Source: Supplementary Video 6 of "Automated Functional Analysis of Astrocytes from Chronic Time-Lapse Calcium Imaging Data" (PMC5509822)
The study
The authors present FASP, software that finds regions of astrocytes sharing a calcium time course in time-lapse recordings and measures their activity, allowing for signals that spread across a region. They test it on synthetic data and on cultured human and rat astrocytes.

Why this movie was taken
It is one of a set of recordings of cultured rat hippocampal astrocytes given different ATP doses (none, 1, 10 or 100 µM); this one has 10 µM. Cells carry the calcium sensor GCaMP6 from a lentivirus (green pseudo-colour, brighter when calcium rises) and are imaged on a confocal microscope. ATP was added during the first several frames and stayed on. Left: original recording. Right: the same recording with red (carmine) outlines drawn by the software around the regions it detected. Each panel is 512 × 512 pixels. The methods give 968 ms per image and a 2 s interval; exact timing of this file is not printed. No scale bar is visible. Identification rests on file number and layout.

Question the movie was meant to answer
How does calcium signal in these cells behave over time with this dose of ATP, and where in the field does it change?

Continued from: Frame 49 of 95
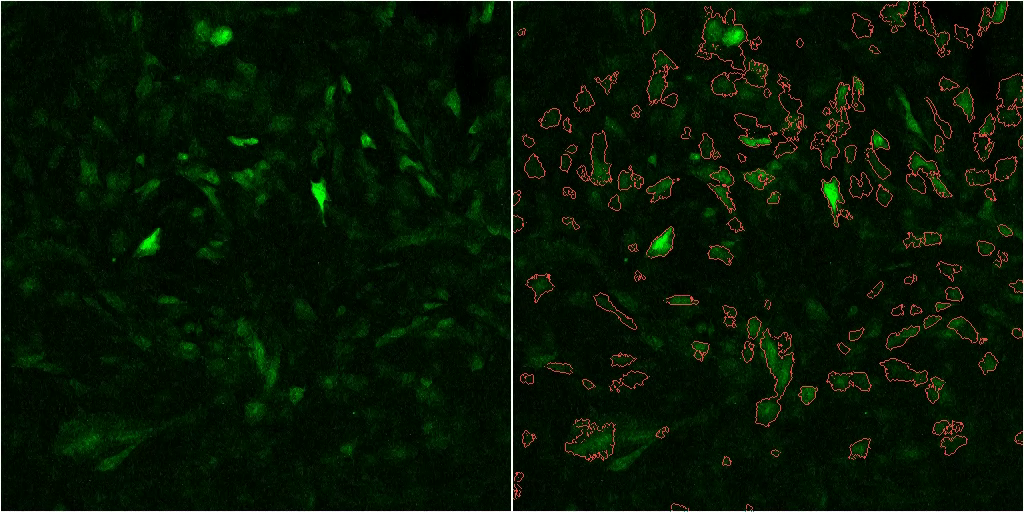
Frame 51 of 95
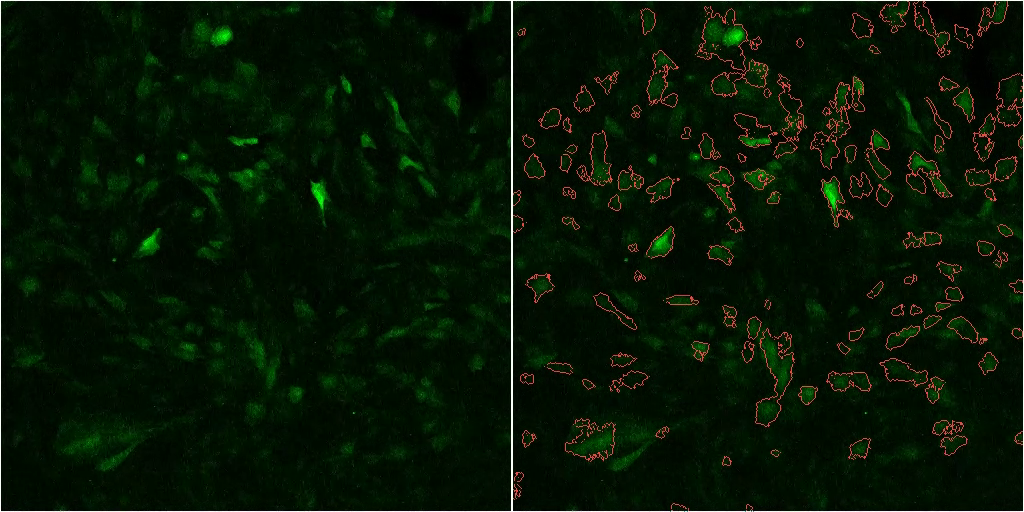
The last two strong responders now join the decline, so clearance is overtaking release even in the late cells. The angular astrocyte left of centre, near its peak at frame 49, dims by 50 and clearly by 51. The tapered cell fades less but remains among the brightest. This order matches their onsets, since both began to climb by frame 45 but the angular cell reached its plateau about a frame earlier. Their late signal therefore needs no special explanation: a late start plus a transient of roughly similar length would produce it.

Both cells rose over about three frames but are falling more gradually, as expected when regenerative store release is fast and SERCA and membrane pumps work more slowly; slow calcium unbinding from GCaMP6 may stretch the fall further. The compact upper-right cell and the lower group also keep fading, and the corner cell sinks from its second spike. Only a few cells still gain: the outer members of the lower-right row, a small upper-right cell and a small cell at mid-height on the right. The large lower-left astrocyte is back near its resting level. No synchronous second round has begun.

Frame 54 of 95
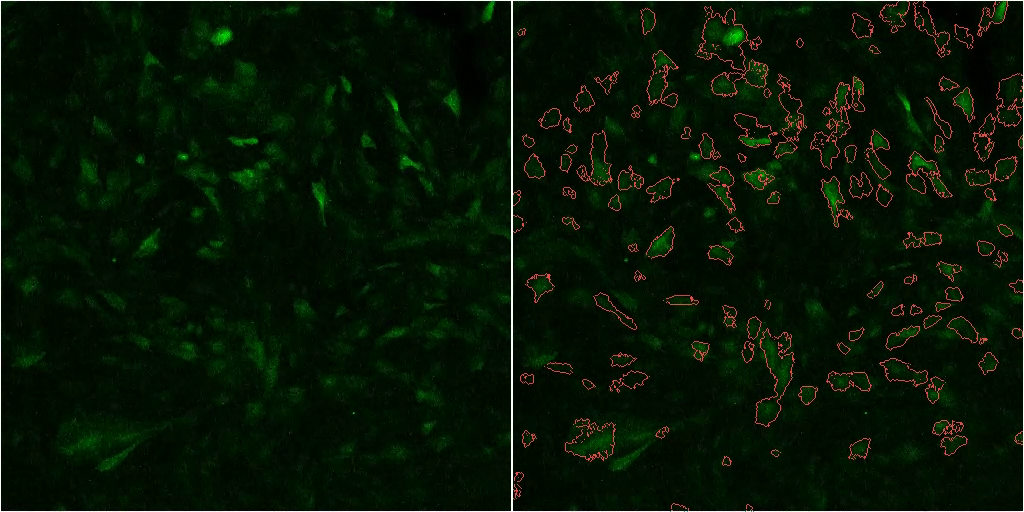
Clearance continues to bring the ATP response down, and the last strong responders are approaching their neighbours' level. The tapered cell and the angular cell left of centre dim progressively from frame 51 to 54, about 6 s at the assumed interval. The tapered cell's soma and lower process fade together, as expected if pumps work throughout the cell. In the lower group, the rounded cell and the small one beside it also sink almost into the background.

Against this decline, the elongated astrocyte in the upper right corner fires abruptly at frame 54. This is its third spike, after those peaking near frames 41 and 48, so it repeats about every 14 s: its IP3 receptors and stores recover quickly enough to release again under continuing ATP. A tapered cell below it near the same edge also peaks a second time, at 53, and the slender upper-right cell regains signal near its upper end. These repeats do not coincide with one another across the sheet, so they look like separate cellular cycles rather than a second collective round. The large lower-left astrocyte stays at rest.

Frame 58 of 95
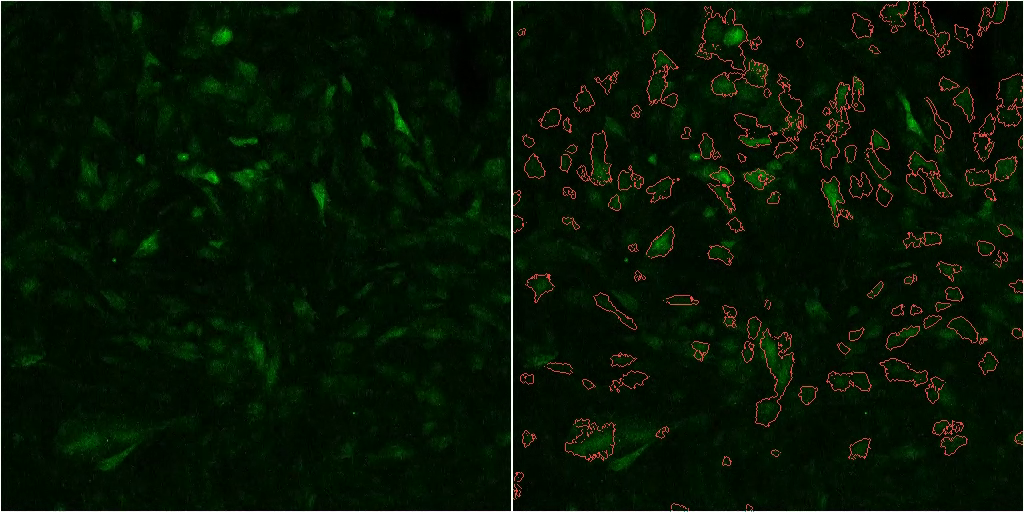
A calcium rise now travels within one astrocyte. In the slender upper-right cell, GCaMP6 is brightest near the upper end at frame 54; by 56 it extends downward, and by 58 the lower soma is brightest while the upper part has faded somewhat. Over about 8 s, release probably passes along the endoplasmic reticulum as calcium opens neighbouring IP3 receptors, with clearance following behind. The cell's first transient in the burst also began at the upper end, which suggests a fixed initiation site. Two overlapping cells firing in turn could look similar. The branched cell below dims meanwhile, so the signal does not visibly pass on. The software outlines no region here, although the signal clearly changes.

The small cell just left of the broad central one, a strong responder around frame 45, fires a second time from 57 to 58. The upper cell of the lower group regains about a third of its earlier rise, and the tapered and angular cells turn slightly upward. The corner cell returns near background by 58, and the compact upper-right cell keeps fading. This is staggered repeat firing under sustained ATP, weaker than the burst and not a synchronous second round.

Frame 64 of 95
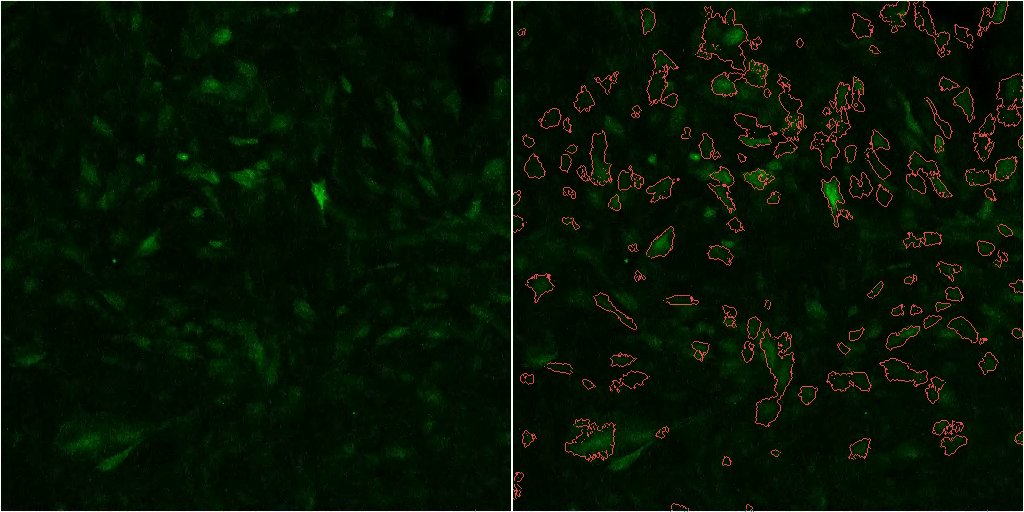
Individual astrocytes now spike again while the rest of the sheet stays quiet. The tapered cell, low through frame 57, brightens clearly from 59, peaks at 61 to 62 and then eases. Its previous peak was at frames 48 to 49, so the peaks are roughly 24 to 26 s apart at the assumed interval, and the second is about two thirds as high. The corner cell lights up for a fourth time at 62 and 63 and is nearly dim by 64, about 16 s after its third spike. The small cell left of the broad central one peaks at 60, about 30 s after its first response.

Such different intervals suggest separate cellular clocks, probably set by how fast each cell's IP3 receptors recover and SERCA refills its stores while ATP keeps IP3 available. Only the corner cell has spiked often enough to suggest a rhythm, and spontaneous firing could add some.

Meanwhile the slender upper-right cell and the top cluster's bright cell fade, while a broad cell below that cluster climbs slowly, over tens of seconds rather than in a spike. A small cell beside the slender one's lower end brightens by 64, too late and too faint to show relay.

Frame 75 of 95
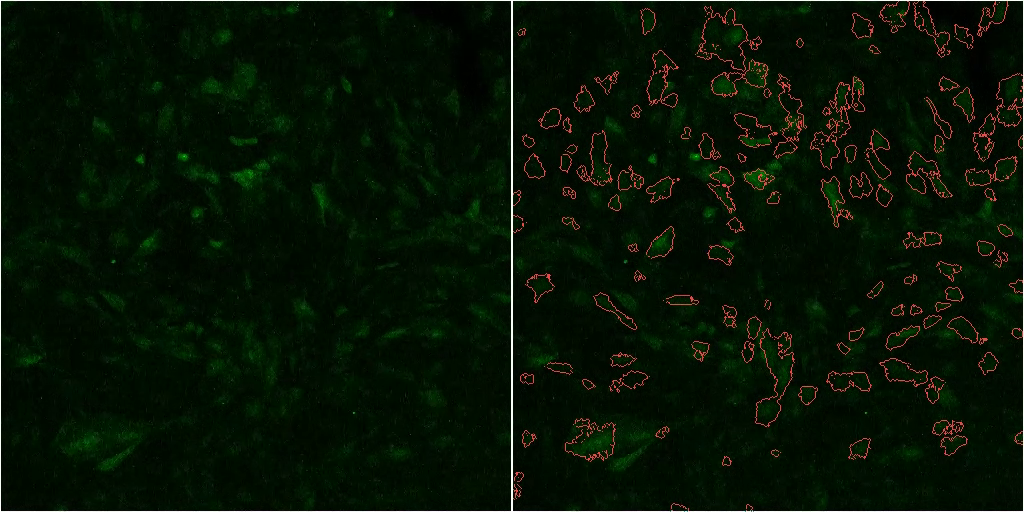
One astrocyte now shows a repeating rhythm while most of the sheet has settled near rest. The corner cell, dark at frame 69, is bright by 71, fading at 73 and near background by 75. This is its fifth spike, after peaks near frames 41, 48, 55 and 63, so it has fired every 7 to 8 frames, roughly 14 to 16 s at the assumed interval, since the burst began: a regular oscillator whose interval lengthens slightly. Sustained ATP probably keeps IP3 present, while IP3-receptor recovery and store refilling set the interval. Its dim neighbours do not follow, so the rhythm looks cell-autonomous.

The tapered cell falls quickly from 64 to 68, then levels off at a low signal as clearance completes its second transient. If its own cycle is near 24 s, its next spike was due near frame 73, but none has started by 75. The slender upper-right cell and the small one beside its lower end also fade. A small cell near the right edge is somewhat brighter from about 69, perhaps a weak response.

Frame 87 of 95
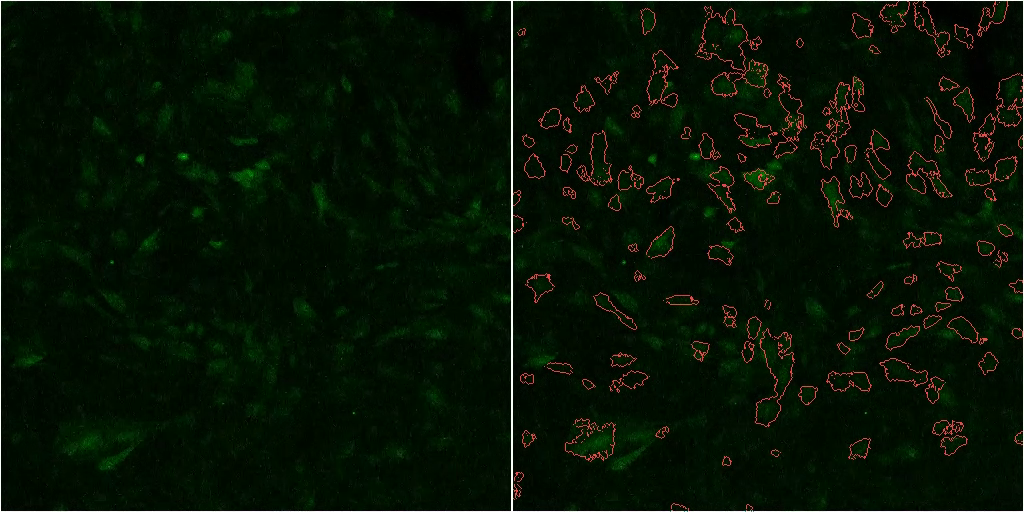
The astrocyte sheet stays near rest through this stretch, about 24 s at the assumed interval, and only the corner cell stirs. It rises weakly at frames 80 to 83, peaking near 81, to perhaps a seventh of the height of its earlier spikes. That comes 10 frames after the last one, so its oscillation has not stopped but has weakened sharply and slowed. Residual signal drains slightly from the top cluster and the elongated cell left of centre, while the tapered cell stays low. The cells that remain brightest, including the cluster above the centre and the large lower-left astrocyte, hold steady, as expected of baseline sensor signal. The tapered cell is well past its suggested 24 s interval without firing, which weakens the idea of a fixed cycle there.

A rhythm that fades while lengthening fits a falling drive. Probably IP3 is dropping towards the level below which release cannot be sustained, through P2Y desensitisation or breakdown of ATP by ectonucleotidases on the cells; incomplete store refilling could also damp the spikes. GCaMP6 alone cannot separate these.

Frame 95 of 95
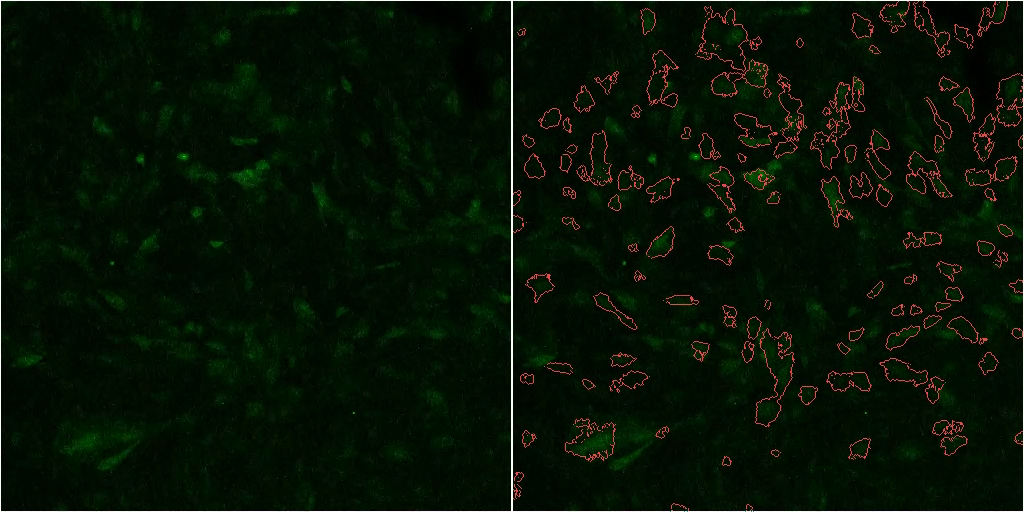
The astrocytes end the recording close to rest: over these last eight frames, about 16 s at the assumed interval, only the corner cell fires, with a weak brief rise at frames 93 and 94 about a quarter as high as its earlier spikes. It comes 12 frames after the previous weak rise, so this oscillator is running down in both size and pace. Elsewhere GCaMP6 changes no more than its flicker, the tapered cell stays quiet, and the sheet has produced no second collective response. The cells can evidently pump calcium back to baseline, but these frames cannot tell whether they have desensitised, lost their ATP to ectonucleotidases or not yet refilled their stores; a fresh ATP pulse could help test this.

Across the movie, the sheet gave a few early spikes, one staggered burst beginning near frame 38 in scattered cells, then sparser, weaker repeats. Its timing fits a shared stimulus read through cell-specific thresholds better than a sheet-wide wave, although the lower-right row suggests some local relay. The companion recording without ATP has no such burst, which supports ATP as its cause.

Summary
These cultured rat hippocampal astrocytes signal with cytosolic calcium, reported by GCaMP6. From other work, ATP activates P2Y receptors, IP3 opens endoplasmic-reticulum stores, and pumps clear the calcium; P2X entry may add to it in rodents, while in human astrocytes the signal is entirely P2Y-driven (PMC5601250). Times below assume 2 s per frame.

The sheet was nearly quiet until about frame 22 (45 s), apart from small changes in two cells near the upper right edge, and then a few cells fired between frames 23 and 37. Around frames 38 to 39 (about 75 s), widely separated astrocytes rose almost together, mostly in the upper half. Recruitment was heavy to about frame 46 (90 s) and trailed on to about 51 in a few cells, with some local groups but no continuous front. Individual cells rose within one to three frames and fell more slowly, as expected of regenerative release followed by pumping. From frame 46 more cells fell than rose. Staggered, mostly weaker repeats followed: the corner cell peaked near frames 41, 48, 55, 63 and 71, and the tapered cell near 49 and 61. After about frame 76 (150 s) only the corner cell stirred, weakly, near 81 and 93, and the sheet ended near its starting state.

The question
Calcium stays low, rises in one staggered burst (mainly frames 38 to 46), declines (46 to 58), and recurs in a minority of cells until about frame 75. Changes occur across the field, including the upper edges, the top cluster, left of centre, below the centre, the lower right and the large lower-left cell, but many cells between them stay dim. Frames 40, 46 and 54 show recruitment, peak activity and recovery; frames 1 and 95 show rest. Scattered onsets favour a shared stimulus met by cells of differing sensitivity. Neighbours do start slightly more alike than chance, so local relay or a mild gradient adds to it. This movie alone cannot show that ATP caused the burst, because its arrival is unmarked. The companion recordings help: by one measure there were about 6 weak active sites without ATP, 7 at 1 µM, 137 here and 290 at 100 µM. With one field per dose, that supports a dose effect without proving it. In both other ATP recordings the response began near frame 19, so the early spikes here may be the first ATP responses, and the later burst is unexplained.

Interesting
First, the corner cell fired five strong spikes 14 to 16 s apart, then two weak ones after 20 and 24 s. It looks like an IP3-driven oscillator running down through desensitisation, ATP breakdown or store depletion. I am confident of the strong spikes, fairly confident of the weak ones, but not of the mechanism. Longer recordings with flowing ATP, an ectonucleotidase inhibitor and store-calcium imaging would separate these.

Second, in the lower right a row of small cells came on one after another between frames 39 and 49, outward from one early responder. It could be slow relay; in cultured astrocytes, waves spread by gap junctions nearby and by diffusing ATP farther out (PMC5640625). Confidence in the order is good, in relay low. Gap-junction block and apyrase would test it. Similarly, a calcium rise moved along the slender upper-right cell (frames 54 to 58), where the software drew no outline; it could be an intracellular wave, or two overlapping cells.

Third, the large lower-left astrocyte fired near frame 29 and again, about half as high, during the burst (frames 41 to 47). Partial recovery of stores or IP3 receptors could explain the smaller repeat; so could a spontaneous first spike and poor sensitivity to ATP. Confidence in both events is good, in the cause low. Paired ATP pulses at different intervals would help.

